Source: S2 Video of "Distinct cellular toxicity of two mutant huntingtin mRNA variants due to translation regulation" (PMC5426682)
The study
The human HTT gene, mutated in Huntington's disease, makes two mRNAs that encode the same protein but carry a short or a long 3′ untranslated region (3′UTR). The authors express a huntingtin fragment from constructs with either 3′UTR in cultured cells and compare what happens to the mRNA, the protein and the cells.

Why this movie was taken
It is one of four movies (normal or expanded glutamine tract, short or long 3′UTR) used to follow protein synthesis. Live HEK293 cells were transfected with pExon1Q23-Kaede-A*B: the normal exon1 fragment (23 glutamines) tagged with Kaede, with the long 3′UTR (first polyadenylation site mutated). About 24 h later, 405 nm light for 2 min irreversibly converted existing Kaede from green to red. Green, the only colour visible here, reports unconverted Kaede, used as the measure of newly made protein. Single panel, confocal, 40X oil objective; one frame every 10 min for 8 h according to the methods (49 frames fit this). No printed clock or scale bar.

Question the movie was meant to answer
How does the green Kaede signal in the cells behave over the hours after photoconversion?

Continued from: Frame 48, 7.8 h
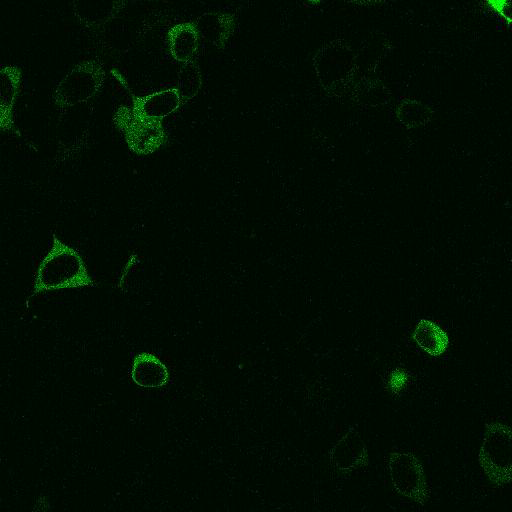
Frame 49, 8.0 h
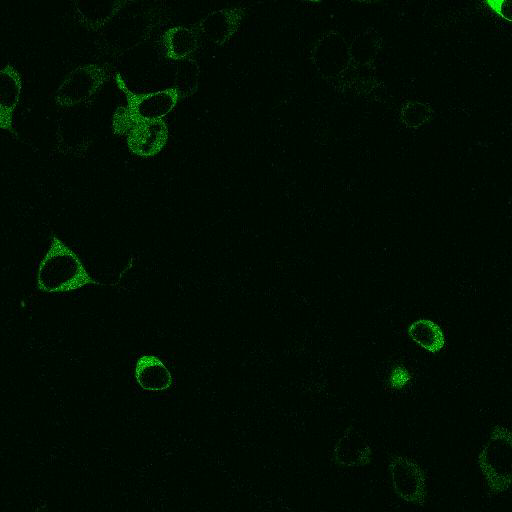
The dividing cell has probably separated its chromosomes and is now in cytokinesis. The lobe rounds into a distinct, dimmer body, with a cleft marking it off from the disc. The disc retains a sharper, curved shadow on the side away from the lobe, as expected of one chromosome set drawn poleward. This favours a second daughter over a bleb, but the lobe shows no chromosome shadow, perhaps because the slice misses it, and abscission cannot be seen.

The mid-left cell now extends a fine thread to its "isolated" piece, so that piece was probably attached out of plane all along, although a new contact is possible. The pair's upper cell regains a clear nucleus, again ruling against mitosis.

Over eight hours, cells refilled the unconverted pool from near zero. The rise was shared and steepest in the first three hours, then diverged: the lower-left cell and the pair's upper cell ended little changed from then, while the right-edge cell rose by about half and the mid-left cell more than doubled, partly in one abrupt step that slice or shape probably contributed to. There is therefore no common plateau. The normal-length fusion stayed diffuse, outside interphase nuclei, with no inclusion evident.

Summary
Transfected HEK293 cells translate a long-3′UTR message into the 23-glutamine exon1–Kaede fusion. Photoconversion removes the existing pool from this channel, so later signal reports newly matured protein minus losses. Cells start near zero at 0.0 h, the brightest pair at about 15% of its 3.0 h level. They brighten from the first ten minutes, probably at first by maturation of fusion made before the flash, then increasingly by new translation. The rise is shared and steepest until about 3.0 h. Afterwards it diverges: the brightest cells level off while several weaker ones keep gaining, although changes in shape, slice and division blur the rates. Expression stays unequal, probably reflecting plasmid dose.

The fusion remains diffuse and outside interphase nuclei, without evident inclusions. During mitosis it fills the cell except around condensed chromosomes. One cell rounds at 2.7–3.0 h, divides by 3.5 h, and its daughters show clear nuclei by 4.3 h. A weak expresser rounds at 4.0–4.3 h, probably pinches at 4.5 h, and its two daughters show dark centres by 4.8–5.0 h. The branched cell draws in its processes by 6.5 h, enters mitosis at 7.2 h and reaches probable cytokinesis by 8.0 h. Other cells repeatedly extend and retract processes and make and break contacts.

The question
Unconverted Kaede rises from near zero to a readily visible level and does not fall back. From 3.0 to 8.0 h the lower-left cell's rim and the pair's brightest cytoplasm end about where they were, the right-edge cell brightens by about half, and the mid-left cell more than doubles, part of it in one abrupt step at 7.3 h that slice or shape probably contributed to. Summed signal over most of the field grows about tenfold by 3.0 h and only by about another sixth by 8.0 h, partly from cells moving into view. So accumulation slows overall without a common plateau. Net signal cannot separate synthesis from maturation and degradation. The companion short-3′UTR, normal-tract movie rises in the same direction, to nearly twice the brightness among its brighter cell areas, but one field each, with unequal expression and some clipped signal, cannot assign that difference to the 3′UTR.

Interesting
1. Starting signal does not predict refilling. The lower-left cell is about a quarter as bright as the branched cell at 0.0 h, yet nearly twice as bright by 3.0 h. It may have started expressing later, hold more mRNA, or have converted more completely; its rounding, and entry into the slice, also contribute. Moderate confidence. Test with z-stacks, the converted signal, a translation inhibitor and single-molecule RNA FISH in the same cells.

2. Daughters restore nuclear exclusion quickly, in both completed divisions: dark centres appear within about half an hour of the two bodies forming, and nuclear spaces are large within about an hour. Rebuilt envelopes therefore do not trap much fusion, or quickly export it; exon1's first 17 residues are known to act as a CRM1-dependent export signal (PMC11753208). The exclusion is clear; its mechanism here is not. Test with a nuclear-envelope marker, an export inhibitor, and Kaede alone or a monomeric tag.

3. The pair's lower cell separates from its neighbour by 6.0 h and shrinks to a small, soft-edged spot that nearly vanishes at 7.0 h, returns at 7.2 h and persists to 8.0 h. That fluctuation favours a cell grazing the slice, but detachment or death remains possible. Low confidence. Test with z-stacks, a membrane marker and a death reporter, including unilluminated controls.

